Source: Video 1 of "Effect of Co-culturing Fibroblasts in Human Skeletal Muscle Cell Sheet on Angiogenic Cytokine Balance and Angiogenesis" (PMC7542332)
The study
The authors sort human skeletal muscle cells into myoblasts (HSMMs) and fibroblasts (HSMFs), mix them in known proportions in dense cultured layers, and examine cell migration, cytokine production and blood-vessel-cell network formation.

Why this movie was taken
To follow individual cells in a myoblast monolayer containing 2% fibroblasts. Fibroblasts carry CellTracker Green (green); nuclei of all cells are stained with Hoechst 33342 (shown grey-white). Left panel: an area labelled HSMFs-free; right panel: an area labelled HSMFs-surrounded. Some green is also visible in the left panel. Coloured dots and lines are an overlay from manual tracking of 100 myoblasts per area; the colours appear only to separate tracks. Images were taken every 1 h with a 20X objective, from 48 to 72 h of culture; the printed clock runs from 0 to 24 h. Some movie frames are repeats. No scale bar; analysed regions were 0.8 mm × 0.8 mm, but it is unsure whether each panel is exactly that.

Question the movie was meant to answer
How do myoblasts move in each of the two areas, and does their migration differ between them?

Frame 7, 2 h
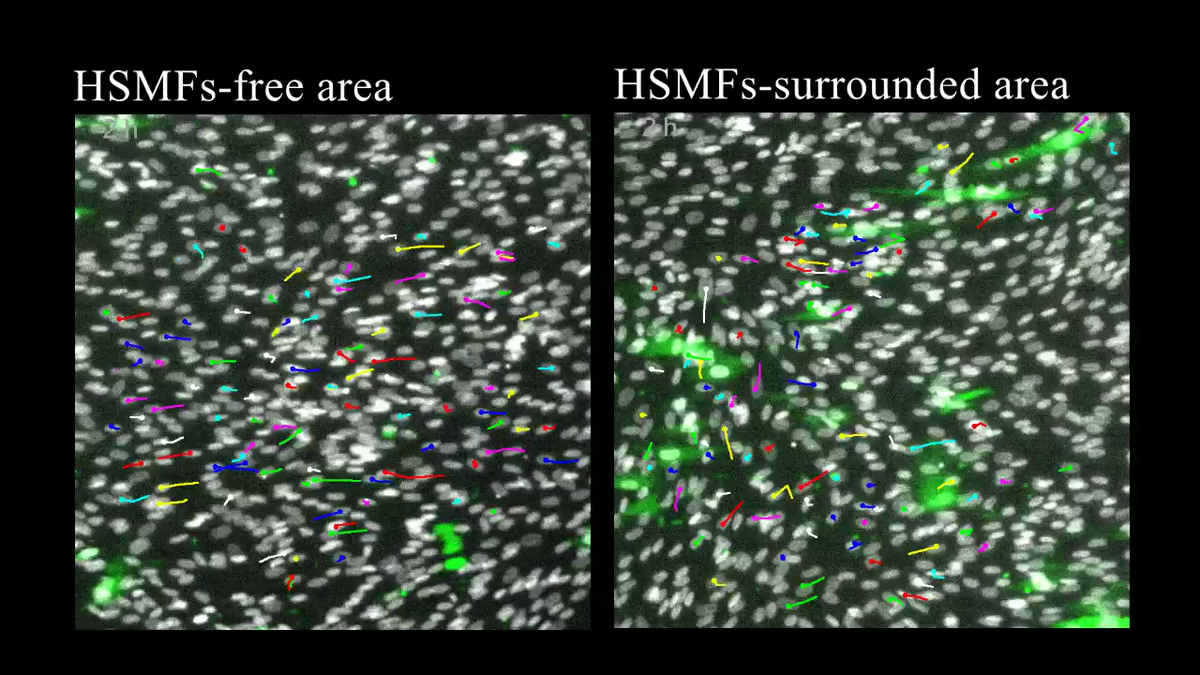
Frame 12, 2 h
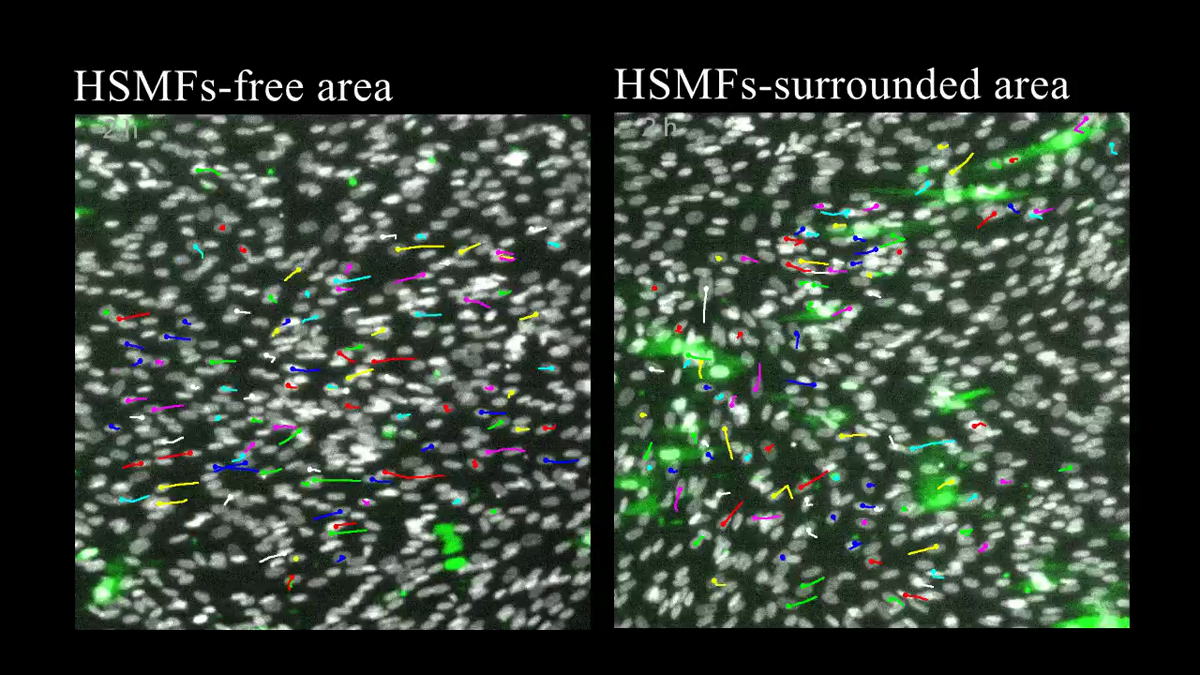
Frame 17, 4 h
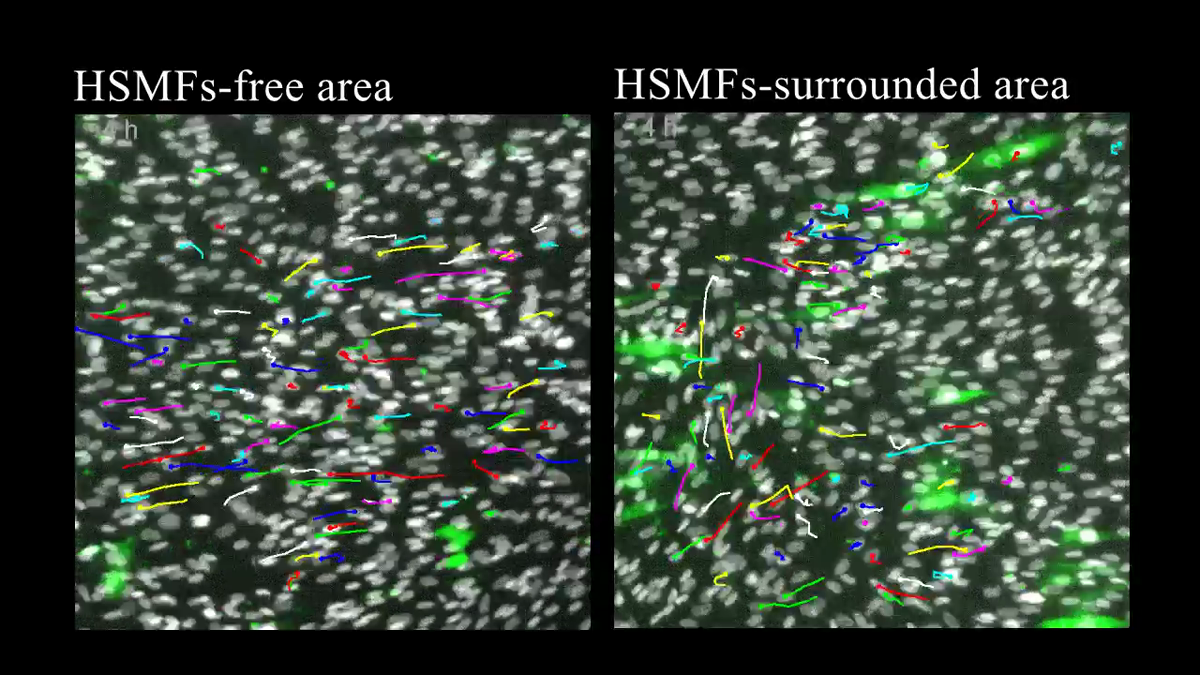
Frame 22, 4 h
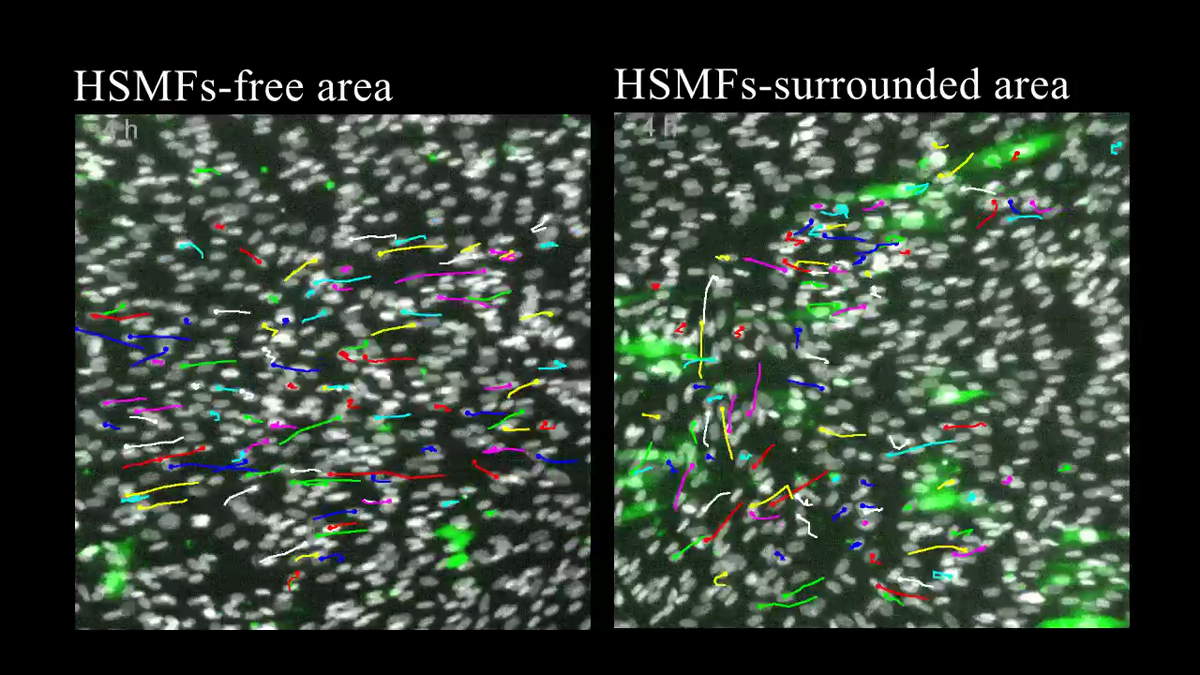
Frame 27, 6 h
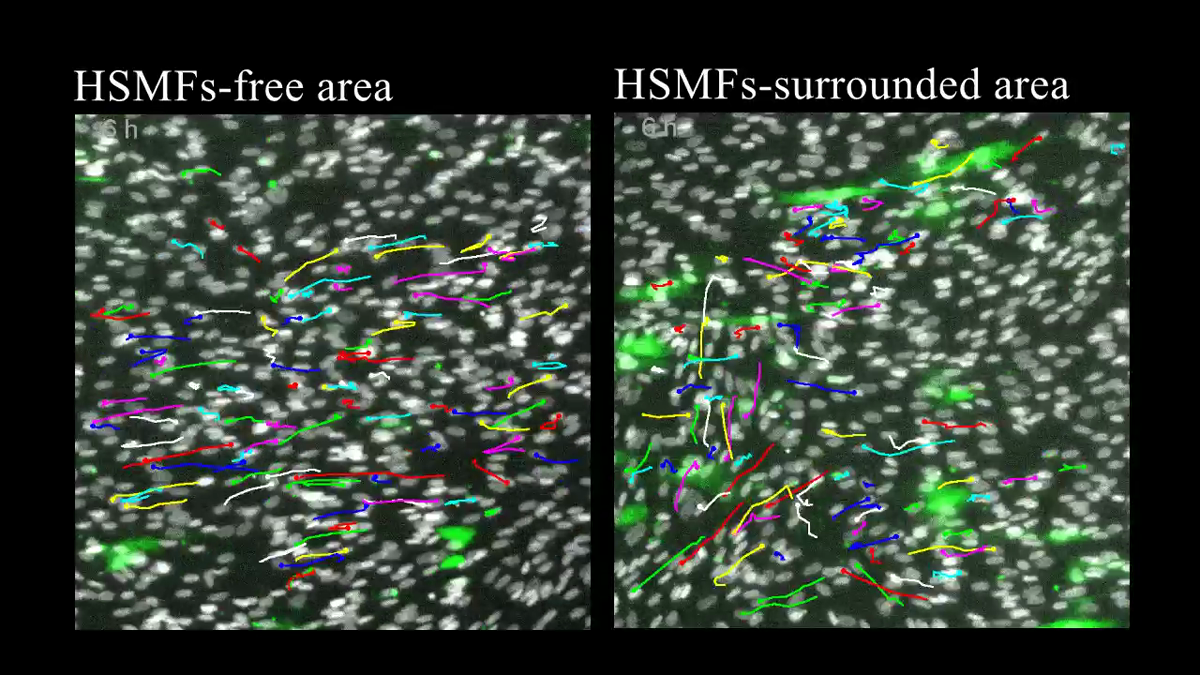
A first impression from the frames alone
Several myoblasts appear to use the same narrow line one after another, like a trail. Seen: from 2 h one tracked myoblast runs along a nearly straight perpendicular line. A second, starting behind it, follows almost the same line by about 10-12 h, and a third occupies and extends along it between about 10 and 20 h. Their paths overlap within roughly a nuclear width, and at least the first two bend toward the lengthwise direction near the same corner. The notes describe a perpendicular lane and right-angled turns, but not this reuse hours apart by different cells. Inference: the route may outlast any one cell, held by matrix left by the first cell or a fibroblast, or by a fixed seam between differently aligned neighbours. Known from other work: C2C12 sheets can keep alignment defects fixed through secreted matrix. Ordinary explanation: aligned packed neighbours act as a channel, so any cell starting there follows the same line.

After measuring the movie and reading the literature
Three muscle cells run one line in relay
In one spot of a crowded human muscle-cell sheet, three cells ran in relay along nearly the same narrow line over about 16 hours; a shorter relay occurs in the area with few fibroblasts, and whether the cells followed a trail or just their aligned neighbours cannot be told from this movie.

What cannot be settled comes first. The movie has no matrix stain, no depth and no unmarked hourly images, so the cause of the shared line is untested. The population test for trail following is weak, and the orientation measurement leans slightly against my preferred reading.

What is seen: one line, three cells. In the surrounded panel a white-tracked cell moves up from y 321 to 276 by 4 h, a yellow one from 378 to 266 by 14 h, a green one from 443 to about 320 by 16 h, all near x 697-708. Yellow stays within 3.5 px of white, green within 6.5 px of yellow, less than a nuclear width. They start on separate places, so this is not one cell tracked twice; a later swap is possible at 2 h sampling. It is a relay: white and green hardly overlap. White and yellow leave to the right, green to the left. Sideways cells cross the line.

Is it special? The fibroblast-poor panel has one comparable but shorter relay of blue, magenta and cyan. An earlier impression of a fourth track there was wrong: white and magenta begin on the same nucleus. Automatic counting gave 12 long shared runs in the free panel and 3 in the surrounded one, of which about 6 and 3 could be confirmed by eye. All of those are lengthwise; the lane is the only upright shared run found. Tracks hours apart show no excess at zero offset, but planted followers show that hidden lines blunt this test. A chance estimate for three upright tracks within 7 px is 0.19-0.63, on my own count of tracks.

Against simple alignment, the upper lane strip read sideways at 0 h, then upright at 2-14 h between mostly sideways neighbours, by more than the masking control explains, although drawn-line remnants remain. A fibroblast lay across the lane at 0-2 h. A layer edge or trail is therefore not excluded.

The source paper reports random movement near fibroblasts and no path reuse; Fig. 3A shows upward arrows near the lane and Fig. 3B removes location; Figs 1, 4 and 5 and Supp. Fig. 2 add nothing on this. The nearest paper opened already proposes that myoblasts in a sheet remodel matrix so that followers take the same path. What is left as new is one relay, in one place, without mechanism. Shared movement along the local axis is my choice at about 65%. Unmarked hourly images and laminin staining along the line would decide.

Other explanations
1. Trail left by an earlier cell, about 12%. For: tight overlap hours apart; trails shown in other cells (PMC8257581, PMC10431708). Against: no zero-offset excess (weak test). Untested: matrix.
2. Seam, second-layer edge or fibroblast-laid track, about 15%. For: upright strip inside a sideways patch (contaminated); fibroblast green covered about half to three quarters of the lane at y 325-385 at 0-2 h; perpendicular layers form in C2C12 sheets (PMC10019763). Against: the fibroblast lies and leaves sideways; sideways cells cross freely. No depth data.
3. Tracking swap or operator error as the whole cause, about 8%. For: manual tracking; 2 h images; long steps; yellow and green wait where white began; in the free panel white and magenta start on the same nucleus, so duplicate tracking does occur. Against: three separate starting points; green climbs steadily.

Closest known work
Nearest: PMC10019763 (opened, passages): C2C12 sheets; stationary defects; cell trajectories follow orientation lines; the authors discuss cells remodelling the coating 'in such a way that their followers tend to migrate along the same path', with oriented laminin as guiding tracks. Same: confluent myoblasts, perpendicular patches, the same idea. Differs: mouse cells, no fibroblasts, defect-scale flow. Left as new: one tracked three-cell relay in a human myoblast sheet near fibroblasts, without mechanism.
PMC8257581 (opened): single MDCK cells leave long-lived fibronectin/laminin footprints that alter their own later movement and that of a second batch of cells; epithelial, on patterns.
PMC10431708 (opened): cancer-associated fibroblasts leave membranous tracks that cancer cells follow; sparse culture.
PMC13594122 (opened, keyword passages; abstract): matrix remodelling stabilises defects in primary myoblasts; no path reuse in passages shown.
PMC7552779 (abstract only): corneal fibroblast fibronectin tracks used by other cells in 3D.

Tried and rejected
Dot linking broke tracks; not used. The segment correlation missed the lane's own overlap and its planted followers were never hidden, so its sensitivity was overstated. The pixel version recovers only 25 px of the yellow-green overlap and none of white-yellow; its sensitivity under hiding is poor. Withdrawn from my first draft: that magenta retraced white 4 h later in the free panel; at 0 h both dots sit on one nucleus. Also withdrawn: 'four tracks on one line' and 'equally striking'. The orientation field in a check is contaminated by the overlay; a check less so in the upper lane strip, but masking shifted the lower lane strip by up to about 0.36. Fibroblast green after about 8 h is contaminated by the green line.

